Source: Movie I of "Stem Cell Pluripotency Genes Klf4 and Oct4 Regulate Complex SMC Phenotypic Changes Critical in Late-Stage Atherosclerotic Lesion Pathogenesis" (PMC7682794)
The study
The authors use lineage-tracing mice, single-cell RNA sequencing and SMC-specific Klf4 or Oct4 knockout to ask which cell states SMCs adopt in advanced atherosclerotic lesions.

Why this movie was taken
It belongs to the checks of a dual lineage-tracing mouse (Myh11-DreERT2 Lgals3-Cre Rosa-tdTomato-eGFP). Tamoxifen activates Dre in Myh11-expressing SMCs, switching on tdTomato and making the Lgals3-Cre allele usable. If such a cell later expresses Lgals3, Cre excises the tdTomato sequence and allows eGFP expression; the label is permanent. The movie shows an explanted piece of aorta in a single view. Red is presumably tdTomato and green eGFP, so overlap would look yellow; the frames carry no labels. Diet, age, frame interval, total duration and scale are not given in the text available.

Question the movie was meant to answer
How do the red and green signals of individual cells in the explant behave over time, particularly in any cell carrying both?

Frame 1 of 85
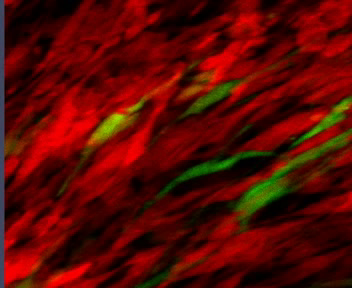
The explanted aorta is a packed sheet of SMC-lineage cells, most still carrying tdTomato, so they expressed Myh11 when tamoxifen was given but have not recombined to eGFP. Their elongated bodies share one axis, as contractile SMCs do in the media, though shape alone cannot establish their phenotype. A minority are eGFP-positive: in these, Lgals3 came on at some point, and Cre cut out tdTomato. Because that cut is permanent, eGFP records past Lgals3 activation, not current expression. These cells remain slender and aligned with their neighbours, so having activated Lgals3 does not require rounding into a macrophage-like form; in other mouse lesion data, Lgals3 is also expressed in SMC-derived intermediate cells and fibrochondrocytes, not only macrophages [PMC8232871].

The switch should leave a transitional period. Excision ends tdTomato transcription, but existing mRNA and protein must be degraded or diluted by division while eGFP accumulates. The long, wavy eGFP cell has little visible tdTomato, suggesting it switched well before filming. The spindle-shaped cell carries both signals in its body and tapering processes, so it probably recombined recently. However, its tdTomato share is higher at one end of the body, whereas soluble proteins should mix within a cell; a tdTomato neighbour overlapping in depth may contribute. Only a tdTomato loss faster than that of tdTomato-only neighbours, with eGFP sustained, would support active clearance in this cell.

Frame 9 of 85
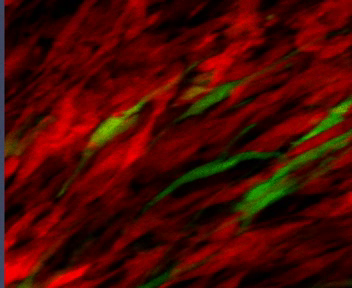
The spindle-shaped cell shifts modestly toward eGFP, but it does not lose tdTomato faster than the rest of the tissue. Cells with no eGFP, which should still be making tdTomato, already lose about 17% of its signal, dim and bright cells alike, and the spindle cell's body loses about as much. That uniform, proportional fall is what photobleaching of tdTomato would do; clearance after excision would be confined to recombined cells. The broad eGFP cell also loses some of its reddish tint, and the spindle cell's eGFP dips by about a tenth, so a slight change of focal depth may add to it.

At the neck of the spindle cell, where tdTomato had interrupted the eGFP, body and process are now joined by a thin eGFP-positive bridge beside a sharper tdTomato patch. This favours the idea that part of its tdTomato belonged to an overlapping neighbour.

The cells otherwise stay elongated and aligned. The wavy eGFP cell keeps its bend while its tip reaches slightly farther along the sheet, through either small movement or focus. No tdTomato-only cell clearly gains eGFP, so no new switch is evident.

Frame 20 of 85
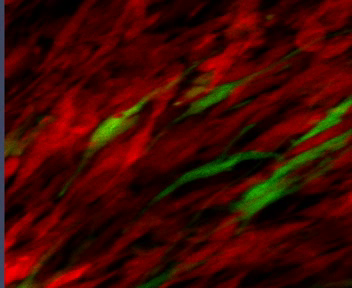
The spindle-shaped cell continues to shift from mixed signal toward eGFP, in its body and the process below it. Leftover tdTomato being cleared after excision could do this, but the tissue as a whole explains most of it: tdTomato-only cells lose a further 14% or so over the same interval, and the spindle cell's body about 17%, a difference too small to separate from slight refocusing. The eGFP cell at the tissue's edge, whose tip still carried tdTomato, loses a similar fraction.

The brightest tdTomato-only neighbours do not hold their signal better than dim ones; all fade in proportion, as bleaching predicts. The small double-signal cells beside the central eGFP cell still look mixed, yet the lower one's tdTomato falls by the same fraction. They look different mainly because they started with much more tdTomato relative to eGFP.

A sharp tdTomato patch persists at the spindle cell's neck while its body changes, further favouring an overlapping neighbour. The wavy cell keeps its bend, with its thin lower process fading but still traceable. No tdTomato-only cell clearly begins making eGFP.

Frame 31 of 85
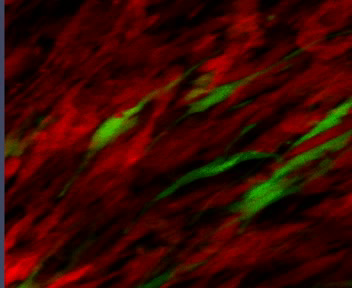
The spindle-shaped cell keeps its eGFP while its tdTomato falls again, and again most of that fall is shared with the tissue. tdTomato-only cells lose about 13% over this interval, including the bright neighbour beside it, without gaining eGFP; the spindle cell's body loses somewhat more, about 18%. Its centre looks greener but is not purely eGFP: it still carries far more tdTomato signal than the wavy eGFP cell does. Its lower end and side lobe stay mixed, probably because tdTomato cells lie above or below those margins.

Sustained eGFP argues against the tissue simply leaving focus. It does not argue against bleaching that affects tdTomato more than eGFP, which remains the simplest reading of a loss spread across every cell. The change comes in two steps, with nothing in between, so its time course cannot show whether loss is smooth.

The small double-signal cells beside the central eGFP cell still carry both proteins. Cell shapes and alignment hold, though the end of the wavy cell's thin lower process is now a small bead. No tdTomato-only cell clearly begins making eGFP.

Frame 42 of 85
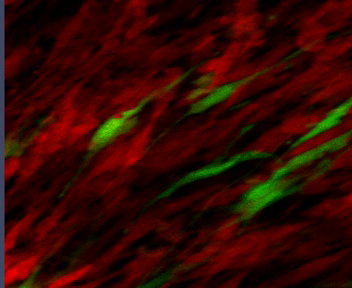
The spindle-shaped cell keeps strong eGFP while tdTomato in its body stalls, even though tdTomato-only cells dim by another 8% or so. Its eGFP brightens slightly at the same time, so a small change in the depth sampled probably offsets the loss; a cell steadily clearing leftover tdTomato should not pause while its neighbours fade. Its upper process does shift further toward eGFP. Since soluble protein should exchange between body and process, this mismatch probably reflects different tdTomato cells overlapping each part, rather than separate clearance rates within one cell. Residual tdTomato is still compatible with a recent switch: a stable protein would fade slowly, especially without division to dilute it, and no cell visibly divides here.

The central eGFP cell becomes slightly more uniform and a little shorter, while the small cells beside it remain mixed. In the wavy cell, the brightest eGFP stretch now lies farther along its lower half and its upper end dims; a small focus change, bending or the start of a redistribution of cytoplasm explains this better than new eGFP synthesis. No tdTomato-only cell clearly gains eGFP, and alignment holds.

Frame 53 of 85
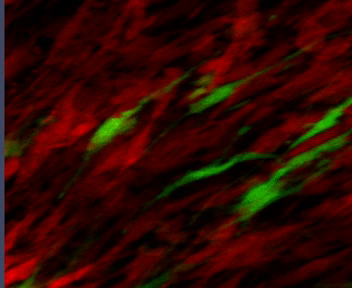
The spindle-shaped cell resumes its shift toward eGFP, now in step with the tissue: its tdTomato-to-eGFP ratio and the signal of tdTomato-only cells both fall by about 8%. Nothing here requires clearance beyond bleaching. The tdTomato patch at its neck persists and dims by about the same fraction, as a neighbouring cell's signal would, so it is still best read as overlap rather than as the spindle cell's own protein.

The eGFP cells begin to draw in. The broad cell narrows at its neck, its flank dims and its body brightens while its total eGFP stays nearly constant; the brightest part of the wavy cell also grows. Conserved signal packed into a smaller bright area suggests that cytoplasm is being gathered into the cell bodies, although a shift in depth could contribute. The small eGFP-positive profile above the wavy cell rounds into a bead, and a rounded tdTomato profile stands out beside the spindle cell's upper process, as retracting processes often do in stressed cells.

These changes arrive together in two jumps because each image is held for several frames, so speeds within the interval cannot be read. The small double-signal cells stay mixed, and no tdTomato-only cell clearly gains eGFP.

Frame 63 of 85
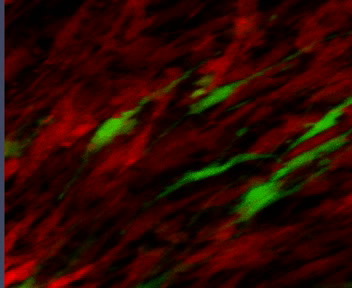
The spindle-shaped cell barely advances, and neither does anything else, because only one new image is shown over this interval. Its tdTomato falls by a few percent, about the same as in tdTomato-only cells, so the apparent slowing says nothing about protein clearance reaching a limit. Its lower end and side lobe stay mixed, probably with help from cells lying above or below.

The small double-signal cells beside the central eGFP cell are changing in another way. The lower one becomes more compact and distinct, and its eGFP brightens by roughly a quarter while its tdTomato hardly changes, so it moves toward eGFP through concentration rather than tdTomato loss. It may be a recently recombined cell drawing itself in, or the mixture may be overlap or autofluorescence, which can appear in both channels in diseased arteries.

The broad eGFP cell's outline sharpens, and the small eGFP bead above the wavy cell shrinks, which continues the drawing-in of processes. The central eGFP cell's long process begins to look uneven. Refocusing alone would not be expected to thin processes while bodies stay bright, but it cannot be ruled out from one image. No tdTomato-only cell clearly gains eGFP.

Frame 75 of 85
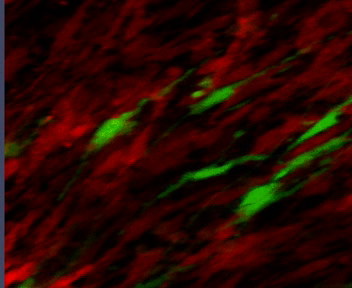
The eGFP-positive cells visibly compact. The broad cell's bright outline shrinks by about 16% while its total eGFP falls by only about 2%, its lower margin tightens, and its link to the process above it thins. The wavy cell's upper end pulls back and a dark gap opens beyond it, while its middle thickens and brightens. The spindle cell's upper process becomes kinked and the central cell's long process uneven and beaded, and dark gaps between tdTomato cells widen. Signal gathered into bodies as processes shorten fits contraction or process retraction in the explant better than a shift of the optical plane, which should dim some cells and brighten others.

The spindle-shaped cell moves further toward eGFP. Its tdTomato falls by about 17%, against about 9% in tdTomato-only cells, the clearest excess so far. Clearance of tdTomato made before excision would do this, but its side lobe shrinks too, so overlapping tdTomato cells moving away could do the same.

A faint tdTomato seam that ran along the broad cell's body has lost its tdTomato, leaving a thin dim line in the eGFP; it was probably a neighbour's process or the border between two eGFP cells. The lower small double-signal cell becomes rounder and brighter, mainly in eGFP, yet keeps both signals. No tdTomato-only cell clearly gains eGFP; the visible eGFP cells had already switched before filming.

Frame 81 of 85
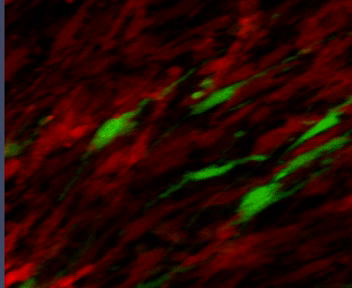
The spindle-shaped cell ends this interval with a more evenly eGFP-positive body, while its lower end still carries some tdTomato signal. Across the movie its eGFP changes little while its tdTomato falls to about a third of the start. Cells that never switched fall to a little under half over the same frames, so most of the spindle cell's loss is shared with the whole tissue and is probably bleaching. Only the small excess, which appears mainly in the last two new images, could be leftover tdTomato being cleared, and changing overlap could produce that too. No clearance rate can be given.

The wavy cell's upper end brightens but does not extend again: it stays short and becomes a blunt, bright tip, as a retracting process does when its contents collect at its end. Its thin lower process dims, while the broad cell stays compact and the link to its upper process remains thin. These persisting shape changes are more easily explained by retraction than by focus.

The small double-signal cells stay mixed, though with a larger eGFP share than at the start. No tdTomato-only cell clearly starts making eGFP, so the movie offers a possible late switch, not its onset.

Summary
In this explant, SMC-lineage cells carry tdTomato until Lgals3-driven Cre permanently removes it and permits eGFP. Most cells remain tdTomato-only; a scattered minority were already eGFP-positive at frame 1. No interval can be given in hours because the movie has no clock, and its 85 frames hold only 16 distinct images, most shown for five or six frames.

The main change is a fading of tdTomato across the whole tissue. Cells that never switched fall to about 43-47% of their starting signal by frame 81, dim and bright cells alike, fastest at first, while eGFP holds. The spindle-shaped cell starts with both proteins and its tdTomato falls to about 33-36%, closely following the tissue until about frame 74 and dropping slightly below it in the last two images. Most of its apparent switch is therefore probably bleaching; only a small excess is left for clearance of leftover protein or a change in overlap.

The second change is compaction. From about frame 47, and clearly by frames 63-81, eGFP gathers into the cell bodies: the broad cell's bright outline shrinks by about a third over the movie with little loss of total eGFP, the wavy cell's upper end pulls back to a blunt tip, and several processes thin or bead. The paper's other movie, of a different field, shows cells drawing in and processes breaking into beads more plainly, so real retraction is more likely than focus drift alone.

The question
The movie answers this partly. Individual signals can be followed, and the cell carrying both does move toward eGFP, the direction a tdTomato-to-eGFP switch predicts (frames 1, 20, 42, 63 and 81). But its eGFP does not rise, and tdTomato-only cells lose nearly as much tdTomato without gaining eGFP. In the other movie, the double-signal cell's tdTomato-to-eGFP ratio falls to about 61% of its start, while tdTomato-only cells there fall to about 54-64%, so it shows no clear excess either. The small double-signal cells also move toward eGFP, partly because their eGFP brightens as they compact, but still look mixed at frame 81.

No switch starts on camera: no tdTomato-only cell clearly turns on eGFP. Double signal is compatible with a recently recombined cell, but the movie does not prove a transition or show when Lgals3 turned on. An unrecombined tdTomato control imaged at the same light dose, or fewer exposures over the same time, would separate clearance from bleaching.

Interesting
First, compaction and beading in both fields could mean contraction, loss of adhesion or stress, including light damage from the same exposures that bleach tdTomato. I am moderately confident that the shape change is real, but not of its cause. Time-lapse z-stacks with a viability dye, at two light doses and with and without a myosin inhibitor, would help separate these.

Second, eGFP cells are scattered and mostly elongated along their tdTomato neighbours' axis. Lgals3 activation may therefore occur in individual cells without loss of SMC-like organisation; in other lesion data Lgals3 is also expressed in SMC-derived intermediate cells and fibrochondrocytes [PMC8232871]. I am confident of the arrangement, but not of their phenotype. Staining for Acta2, Myh11 and current Lgals3 would test this, while a multicolour clonal reporter would test shared ancestry.

Third, the lower small double-signal profile becomes compact, rounder and brighter in eGFP. It could be a recently recombined cell, a cell fragment, a phagocyte containing labelled debris, or autofluorescent material. Confidence in any one is low. Spectral imaging, nuclear and macrophage-marker staining, and PCR for the recombined allele in sorted double-positive cells would distinguish them.

